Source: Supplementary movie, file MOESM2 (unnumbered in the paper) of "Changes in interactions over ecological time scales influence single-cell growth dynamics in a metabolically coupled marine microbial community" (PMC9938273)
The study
The authors study a two-species marine community living on chitin: a degrader, Vibrio natriegens, which secretes chitin-cleaving enzymes, and a cross-feeder, Alteromonas macleodii, which cannot use chitin or its breakdown products and relies on by-products released by the degrader. Cells in a microfluidic chip receive medium pumped from a separate batch culture, so they experience its changing environment without altering it.

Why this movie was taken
It is one of four movies, one per pairing of imaged species and batch culture. Here wild-type A. macleodii is imaged while the feeding batch holds both species in minimal medium with 0.1% chitopentaose. Phase contrast, greyscale, 100x objective, no fluorescent marker; one panel cropped to a single mother machine growth channel (25 µm long, 1.4 µm wide). One image every 5 min at room temperature; the printed clock (read as h:min) runs from 00:00 to 39:55. No scale bar.

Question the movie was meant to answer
Do the cross-feeder cells in the channel grow and divide, and does their growth rate change over the recording?

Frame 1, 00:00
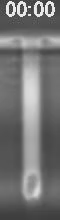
A single Alteromonas macleodii cell sits at the closed end of the growth channel, with the rest of the channel empty, so any later filling should trace mainly to this founder unless other cells enter. Phase contrast shows its dense cytoplasm as a small dark oval about 3 µm long, with no visible constriction. That fits a short, undivided cell, but one frame cannot say whether it is growing, lagging or dormant. Lengths here take the channel as 25 µm long; on that scale it would be almost 3 µm wide instead of 1.4 µm and the cell about 1.4 µm wide, against the 1 × 2–3 µm reported for the species (PMC11325263). Absolute lengths may therefore be overstated, by up to twofold, while growth ratios and doubling times hold.

The opposite end opens onto the flow channel, from which solutes diffuse in to the cell. If the cell grows, its descendants should be pushed toward the opening and eventually washed away, so elongation and division can be followed directly.

The carbon supply is set elsewhere. In the feeding batch, V. natriegens can cleave and consume chitopentaose, while A. macleodii can use neither it nor its breakdown products. This cell therefore depends on by-products the degrader releases (probably small organic acids such as acetate), and it competes for them with the A. macleodii in the batch. The test is whether it starts growing only after those by-products accumulate, and whether growth slows once they are depleted. At time zero the degrader has probably released little, so a lag would be expected.

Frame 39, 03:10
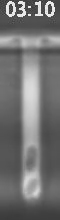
The founder is growing, and it has completed its first visible division, so A. macleodii is not waiting out a long lag as I predicted, although it starts slowly. It becomes roughly 1.6–1.7 times longer by 02:40, when it narrows near its middle; its length implies a doubling time near 4 h at first and about 3 h later in the cycle. By 03:10 two cells lie apart at different angles, with about twice the founder's starting length between them, showing that septation and separation are finished. The daughter nearer the opening is the longer one.

The cell must be drawing on some carbon and energy source early. V. natriegens may already be releasing by-products in the batch, but carry-over nutrients or internal reserves could also support this first cycle; the slow start could reflect by-products building up or the cell's own recovery, and the images cannot separate them.

The founder leaves the closed end and returns several times, at 00:10, 00:35, 01:05 and again from 01:40 to 02:00. That is movement, not growth: it fits loosely in the channel, and either fluid motion or flagellar swimming could shift it. Cell length is therefore the better measure of growth here.

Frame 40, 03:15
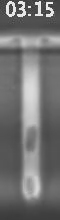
The two sisters have come fully apart, confirming that they are independent cells. The outer daughter has moved about 3 µm toward the opening in 5 minutes with no measurable change in length, leaving a cell-free gap of roughly 4 µm. Growth cannot explain this, because the sisters no longer touch and neither lengthened enough to push the other. Brownian drift alone could carry a detached cell this far in a few minutes; flagellar swimming or slight fluid motion is also possible, and frames 5 minutes apart cannot separate them.

The inner daughter stays at the closed end but has turned to lie along the channel, so the lengths compare better: about 3 µm against just over 4 µm for its sister. Division may have been somewhat unequal, though the bright halo around the inner cell could make it look shorter.

My expectation that growth would push descendants out applies only once the channel is packed. Until then, loose cells could drift out, so cell number may underestimate growth.

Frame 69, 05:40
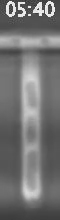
The lineage is well into its second cell cycle: the outer daughter has divided and the inner one is nearing division size. The outer cell lengthens from about 4 to 6 µm and narrows at its middle by 04:50. At 05:00 two nearly equal cells of just under 4 µm suddenly lie about 3 µm apart, roughly two hours after their mother was born. The gap again reflects loose movement rather than pushing.

The inner daughter grows from under 3 to about 6.5 µm without a clear constriction. It started shorter, which supports the unequal first division, and probably needs longer to reach a similar division length.

Total cell length rises from about 7 to 14.5 µm in 2 h 25 min, a doubling time of just over two hours. That is clearly faster than the founder, which needed about three hours for its first doubling, so growth has sped up, as expected if usable by-products are accumulating, though recovery from an earlier poor state would look the same. Roughly fourfold growth since the start makes internal reserves an inadequate explanation, so the cells must be importing carbon, plausibly *V. natriegens* by-products, though carry-over in the medium remains possible.

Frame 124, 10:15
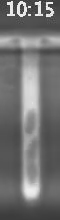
The lineage keeps growing and dividing while it steadily loses cells through the opening, so three or four remain for most of this time. The innermost cell divides by 06:00, giving four. From then to 10:15 five more divisions are completed, but seven cells disappear, always the outermost one: by 06:20, 07:15, 08:00, 08:15, 09:40, 10:05 and 10:15. In four of these cases the cell is seen in the mouth five minutes earlier, so export is directly supported and needs no lysis. By 10:15 only two bodies are left, the outer half is empty, and total cell length has fallen from about 15 to 11.5 µm. That drop reflects export, not starvation or shrinkage.

The innermost cell, born at 08:00, lengthens from about 3.3 to over 7 µm by 10:15, a doubling time near two hours, and now shows a constriction. Growth rate therefore shows no clear change, and a usable carbon supply evidently persists, plausibly *V. natriegens* by-products. Gaps between cells, and an outer cell that jumps several micrometres outward at 08:45, suggest that drift or swimming helps remove them alongside pushing, as anticipated.

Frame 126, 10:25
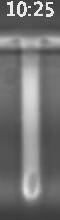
The long inner cell finishes dividing, and then the channel abruptly loses most of its lineage. The possible constriction at 10:15 was a real septum: by 10:20 the roughly 7 µm cell has become two cells of about 3 and 4 µm, so summed length is conserved. All three cells have also shifted toward the opening, leaving about 5 µm empty behind the innermost one, which growth cannot explain.

Five minutes later only one cell of about 3.5 µm remains, at the closed end. It is most likely the innermost daughter moved back inward, because cells can hardly pass each other here, though entry of an outside cell cannot be excluded. Its two neighbours have probably left through the mouth; lysis is less likely, as no remnants are visible. Opposite movements favour flagellar swimming over a single bulk flow, although diffusion could contribute.

Total cell length therefore drops from about 11.5 to 3.5 µm through loss, and says nothing about a slowdown in growth. The lineage effectively restarts from one newborn-sized cell.

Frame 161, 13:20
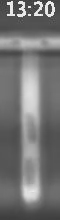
The surviving cell regrows the lineage without a pause, giving the cleanest growth measurement so far because nothing visibly leaves or enters. It lengthens steadily, about 1.7-fold by 12:20, a doubling time near two and a half hours. By 12:45 it has divided into two daughters of similar size, just over 4 µm each. Both keep growing, and by 13:20 total cell length is about 9.5 µm, nearly three times that of the cell left at 10:25.

This rate is close to the earlier cycles, at most slightly slower, so the heavy losses around 10:20 did not reflect failing physiology. Continued growth over 13 hours means the cells are still importing usable carbon, probably by-products of *V. natriegens*. One possible reason for the near-constancy is that uptake is near saturation, so changes in substrate concentration would barely alter the rate; the movie cannot test this.

The sisters lie about 2.5 µm apart, and the inner one has moved off the closed end, so drift or swimming, not pushing alone, still spaces them.

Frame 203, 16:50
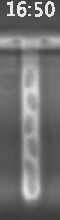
The lineage divides through two rounds, but growth now shows its first signs of slowing. Both sisters lengthen to about 6 µm by 13:55 and divide by 14:25, giving four cells, with total cell length still doubling in about two hours. The outermost daughter is gone at 14:35, five minutes after lying several micrometres inside the mouth, with a gap behind it and its neighbours still in place; no remnant is left, so it most likely drifted or swam out. Ten minutes later the others shift apart as well.

The three remaining cells keep the fast rate until about 15:25. From about 15:35 to 16:40 they lengthen with a doubling time of only 4–5 h. By 16:50 the outer two have split into four daughters of only 3–3.5 µm, while the innermost, about 5.5 µm, is still undivided about 2 h 25 min after birth. Because summed length includes every descendant, losses cannot explain this slowing, though blur makes the rate approximate.

The shorter daughters fit slower growth, since bacteria such as *E. coli* are smaller in poor media (PMC11137094). By-products may be running down as the batch community consumes them; oxygen or pH changes are alternatives. Later cycles must confirm this.

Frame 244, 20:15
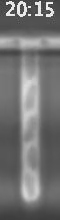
The slowing is confirmed: *A. macleodii* is still growing, but far more slowly than before. The innermost cell completes its overdue division by 17:25, leaving six cells of only 3–3.5 µm. No further division is visible over the next 2 h 50 min, longer than a full earlier cycle. By 18:30 the outermost cell sits in the mouth; by 19:05 it has left. The other five lengthen from about 15 to 18–19 µm, implying a doubling time of roughly 8–10 h, though blur and tilt limit precision.

The order of events fits cells completing divisions already under way while biomass growth falters, leaving small daughters that need much longer to reach division size. Depletion of *V. natriegens* by-products in the batch is the likely cause; oxygen, pH or waste could contribute. Crowding is less likely, since small molecules diffuse along 25 µm within seconds.

The inner cells keep their order and shift gradually outward, so growth probably now contributes to pushing, as first expected.

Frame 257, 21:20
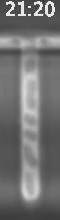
The lineage resumes dividing, at a smaller size and without growing any faster. The middle cell of the five, about 5 µm long, constricts by 20:50 and is two cells by 20:55–21:00, roughly four hours after its birth, twice the earlier cycle. It was born at a little over 3 µm, so it has grown only about 1.6-fold before dividing. Its daughters are so short, near 2–2.5 µm, that by 21:05 they lie almost across the channel.

The outermost cell probably divides too: its long body at the mouth is replaced by a short oval by 21:05–21:10, with the outer daughter apparently lost or leaving. Partial displacement out of the mouth is a weaker alternative. The inner two cells barely lengthen, while the cell next to the outermost grows slightly to about 5 µm.

Division at about 5 µm instead of 6–7 µm, before the cell has doubled, means septation here runs somewhat ahead of biomass. Such reductive division is known in other bacteria as nutrients run out, and fits declining *V. natriegens* by-products, though the movie cannot identify the limiting factor.

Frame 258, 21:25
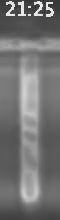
The lineage does not visibly change over these five minutes: all six cells keep their order and roughly their positions, with no new division or loss. This says little about growth rate, because a doubling time of 8–10 h would lengthen a 4 µm cell by only about 0.03 µm here, far below what can be resolved.

The two newest daughters still lie steeply tilted across the channel, and the short outermost cell remains at the mouth. Neighbours on both sides probably hold the daughters in place, unlike the free sisters at 03:15, which drifted about 3 µm in the same time.

The long cell beside the outermost one looks much paler. Lysis would also lower its phase contrast, but the channel edges and mouth change appearance too, so a focus shift is the likelier cause; whether its dark body returns in later frames will settle this.

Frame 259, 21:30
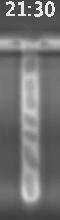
The lineage again shows no resolvable growth, division or loss. All six *A. macleodii* cells keep their order and positions, and the two short daughters remain tilted across the channel. Five minutes is still too short to measure lengthening at the current slow rate.

The frame does help settle the fate of the pale cell beside the outermost one. Its body, about 5 µm long, is visible again as the channel mouth and walls sharpen, so the fading was mostly a focus change. A lysed cell would not regain its dense cytoplasm, so the lineage is slowing without visible death.

That cell now looks faintly lighter near its middle, possibly an early septum. If it divides at about 5 µm, well below the earlier 6–7 µm, it would be another case of division at reduced size, probably as *V. natriegens* by-products decline. The contrast is too weak to call this a division until two separate cells appear.

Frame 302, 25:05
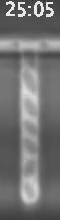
The *A. macleodii* lineage keeps growing slowly and dividing, now at a small size. The previously pale cell's faint lighter middle was a real septum, because two short cells occupy its place by 22:05. Positions barely change until 23:25, but growth has not stopped: the innermost cell lengthens steadily from about 4 to 5 µm, a doubling time of roughly 7–8 h.

It and its neighbour then constrict, and by 23:40–23:45 both have divided, leaving a stack of very short cells, several lying across the channel. The innermost cell took about six and a half hours, roughly three times the early cycle, yet it nearly doubled from its birth length of about 2.8 µm. Its division is therefore not reductive: growth and septation are again roughly in step, at a smaller size, as expected if *V. natriegens* by-products are scarce, though the limiting factor remains unidentified.

The cell long held in the mouth leaves at 23:30 and the next one follows at 24:40, while the stack moves outward in steps. With these two losses and two divisions, seven cells remain at 25:05. Several then turn along the channel and spread outward, so rotation and loose movement contribute to the push as well as growth. Intact dark bodies give no sign of lysis.

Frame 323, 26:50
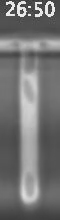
The lineage is again losing cells through the mouth, and the innermost *A. macleodii* cell is left behind as a clean test of growth. Seven cells at 25:05 become six by 25:10, five by 25:35, four by 26:05 and three by 26:35, the outermost of them partly hidden in the mouth at 26:50. No new division or cell remnant is visible, so export is far likelier than lysis.

Growth alone cannot drive this exodus. The innermost cell stays at the closed end while a gap opens beyond it, reaching roughly 11 µm, so it is not pushing the others. Drift or swimming is more probable, helped by crowding relaxing as cells leave.

The innermost cell lengthens from about 3 to 4 µm, though turning along the channel may account for part of this. It still seems to grow between 26:15 and 26:50, when already aligned, so some carbon remains usable; a rate estimate needs longer tracking.

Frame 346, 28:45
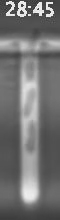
The three remaining *A. macleodii* cells keep growing slowly, without a completed division or a clear loss. The innermost cell lengthens from about 4 to 5.5 µm, implying a doubling time of roughly 4–5 h, and a waist appears near its middle from about 28:20, so it is preparing to divide. Its neighbour grows from just over 4 to about 5 µm; blur and tilt are too large to say whether the two rates really differ. Growth is therefore well below the early two-hour rate but has not stopped, so some usable carbon still reaches the cells, probably residual by-products of *V. natriegens*.

The innermost cell leaves the closed end after 27:10 and has moved several micrometres outward by 27:50, with nothing behind it to push. Drift or swimming must account for this; it then slows near its neighbours. By 28:45 the outer two cells have shifted 1–2 µm inward, again ruling out growth-driven export. A dark body outside the mouth, present from about 28:20, could be an outside cell or a departing daughter, so the outermost cell's ancestry is now less certain.

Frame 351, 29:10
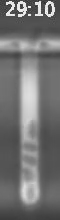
The lineage completes another slow cell cycle: both long inner cells divide, raising the count from three to five. At 28:50 the outer of the two roughly 5–5.5 µm bodies has become two short cells, and the innermost is deeply constricted; it too is two cells by 29:05–29:10. Their summed lengths are conserved, and the outermost cell still bars the way in, so division explains the increase better than entry. The innermost cell was born around 23:40, making its cycle about five hours, in line with the slow growth rate. Little net lengthening would be resolvable over these 25 minutes.

The whole lineage also moves away from the mouth, about 4.5 µm by 28:50 and, after a pause, again by 29:10, when the outermost cell shifts roughly 6 µm and the innermost reaches the closed end. Growth would push outward, so a brief fluid or pressure disturbance, or swimming, is likelier. In the second shift the middle two daughters swing across the channel, showing that they have separated fully.

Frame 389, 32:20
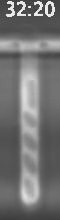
The five *A. macleodii* cells keep growing slowly, with no division and no change in number over more than three hours. The four inner ones, all born from the divisions around 28:50, remain undivided about 3.5 h later, already well past an early two-hour cycle. Their summed length rises about 1.3- to 1.4-fold from 29:35 to 32:20, and the outermost cell lengthens by about a fifth after 30:15, so the doubling time is roughly 6–8 h. Some carbon evidently still reaches them, probably scarce *V. natriegens* by-products.

Until about 30:30 the lineage is restless: from frame to frame the outermost cell moves 2–3 µm in and out while the inner cells pack against the closed end and spread again, some swinging across the channel. At 30:10 the outermost cell lies near the mouth, and at 30:15 a cell of the same size is 4 µm further in. It probably returned, but loss and replacement cannot be excluded. Growth cannot drive such back-and-forth motion; swimming or pressure changes in the medium are likelier.

After 30:35 the stack settles and the inner cells lie obliquely, each about 2.5–4 µm long by 32:20; longer bodies cannot lie across the channel, so growth probably helps hold this orientation.

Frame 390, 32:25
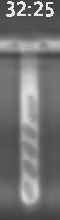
The *A. macleodii* lineage is pushed closer together toward the closed end, with no division, loss or resolvable growth in these five minutes. The outermost cell moves about 2.5–3 µm inward while keeping its length of roughly 4.5 µm. The next cell shifts about 2 µm, the two after it about 1 µm each, and the innermost, already against the end wall, hardly moves. This graded displacement closes the spaces between cells, as expected when loose cells are driven into a dead end.

Growth would push outward, so it cannot be the cause. The outermost cell may have swum inward and pressed on its neighbours, or a brief pressure change may have moved them all, as suspected around 29:10; the images cannot separate these. The four inner cells stay oblique, so their lengths remain comparable. The slack they had also means slow growth was probably not yet packing the lineage tightly enough to drive export.

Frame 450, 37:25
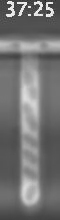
The *A. macleodii* lineage completes another cycle, slower still, and growth now helps push cells out. The inward squeeze of 32:25 proves brief: about half of it is undone within five minutes and nearly all by 33:00, as expected for a passing pressure change or a swimming cell. The outermost cell has divided by 33:25, and its two daughters have apparently left by 34:55 and 36:35. The innermost divides by 36:15, its second neighbour by 36:50 and the outermost of the four by 37:25, while the one between those two, about 5 µm long, remains undivided. Four divisions minus two exports account for the rise from five cells to seven.

These inner cells divided at roughly 4.5–5.5 µm. Born about 28:50, the innermost took a little over 7 h and the others about 8–8.5 h, against five hours for the previous cycle. Their lengthening gives a doubling time of roughly 6–9 h. Some carbon therefore still arrives, probably scarce *V. natriegens* by-products.

From 33:15 the innermost cell stays against the end wall while its neighbours elongate and move progressively outward, as growth-driven pushing predicts. Drift or swimming could still assist cells near the mouth.

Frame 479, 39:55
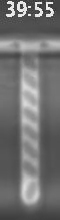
The *A. macleodii* lineage finishes its slow round of divisions and ends the recording still growing, with cells crowding out to the mouth. The one inner cell left undivided at 37:25, about 5 µm long, has become two oblique short cells by 38:15, raising the count from seven to eight. If it was born about 28:50, its cycle took roughly 9 h. No further division, clear loss or lysis follows.

The outermost cell shifts more than 1 µm outward by 37:50 as the outer pair turns oblique, a loose rearrangement. From 38:15, the innermost cell stays at the end wall while displacement rises gradually to about 1 µm near the mouth. This smooth gradient fits slow elongation throughout the stack, with a doubling time of very roughly 10–14 h, although part could come from cells turning more lengthwise.

Overall, after a first cycle of about three hours, growth held near a 2–2.5 h doubling until about 15:30, then fell to a slow, variable regime that never visibly stopped. That fits rich, then scarce *V. natriegens* by-products, but nutrients were not measured here.

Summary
*Alteromonas macleodii* cannot use chitopentaose, so cells in this channel depend on carbon delivered in medium from the mixed batch, presumably by-products released by *V. natriegens*. One founder grew slowly at first, dividing after about three hours. Its lineage then doubled in length every 2–2.5 h, dividing at roughly 6–7 µm, until about 15:30. Loose cells moved freely and left through the mouth, at least seven of them between 06:00 and 10:15, leaving one cell at 10:25, most likely from the lineage, which regrew without delay.

Between about 15:30 and 17:00 growth slowed, but divisions continued and left shorter daughters. By 20:15 the estimated doubling time was 7–10 h. Successive innermost cells, after cycles of about 2–3 h, took about 6.5 h (17:05–23:40), 5 h (23:40–28:50) and 7 h (28:50–36:15) to divide. Export left three cells by 26:35, and further divisions raised the count to eight by 38:15. No lysis was visible. Declining by-products are the likely cause of the slowdown, but other changes in the batch medium could contribute.

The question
The cross-feeder cells do grow and divide, and the movie shows this clearly: divisions are complete by 03:10, 12:45, 29:10 and 38:15. Growth also slows. The cleanest fast interval is 10:25–13:20, with a doubling time of 2–2.5 h and no visible loss or entry. Slowing first appears at about 15:30 and is confirmed by 17:25–20:15; later cycles last about 5–9 h. Growth persists to 39:55.

The size of the change, roughly three- to fourfold, is clear, but late rates remain rough and this is one channel. Absolute lengths depend on taking the channel as 25 µm long, which disagrees with its stated width by about twofold; rates do not. Cell counts alone mislead: 10:25 shows one cell during fast growth, and 39:55 shows eight during slow growth. The cause is not shown. In the paper's companion movies, single channels too, *V. natriegens* on the co-culture has slowed strongly by about 10 h and stops lengthening near 20 h, while *A. macleodii* on a mono-culture batch still divides about every 1.5–2 h at 34–38 h. That favours a change in the co-culture medium over ageing in the chip, without naming the limiting factor.

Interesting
1. Division size falls from 6–7 µm to about 5 µm as growth slows. Some divisions around 16:50–21:00 came before the cells had doubled, but the innermost cell then nearly doubled, from about 2.8 to 5 µm, before dividing at 23:40. Size therefore seems to settle at a smaller value rather than keep shrinking. Confidence is moderate, because blur limits length. A membrane dye and controlled nutrient downshifts would test it.

2. Slow growth is uneven in time: the innermost cycle shortens to about 5 h (23:40–28:50) between cycles of 6.5 and 7 h. This could reflect a secondary carbon source, cross-feeding on released waste or cell-to-cell variation. Confidence is low, since neighbouring cells do not differ beyond measurement error. Many lineages tracked alongside batch metabolite measurements would show whether the recovery is shared.

3. Cells move without growth pushing them, even inward (28:50–29:10, 32:25) and back and forth within minutes (29:10–30:30), and a burst of loss follows 10:20. Non-growth movement is certain; swimming, diffusion and pressure changes are not distinguished. Flagellar mutants, faster imaging and tracer beads would separate them, and show whether motility biases which cells remain.

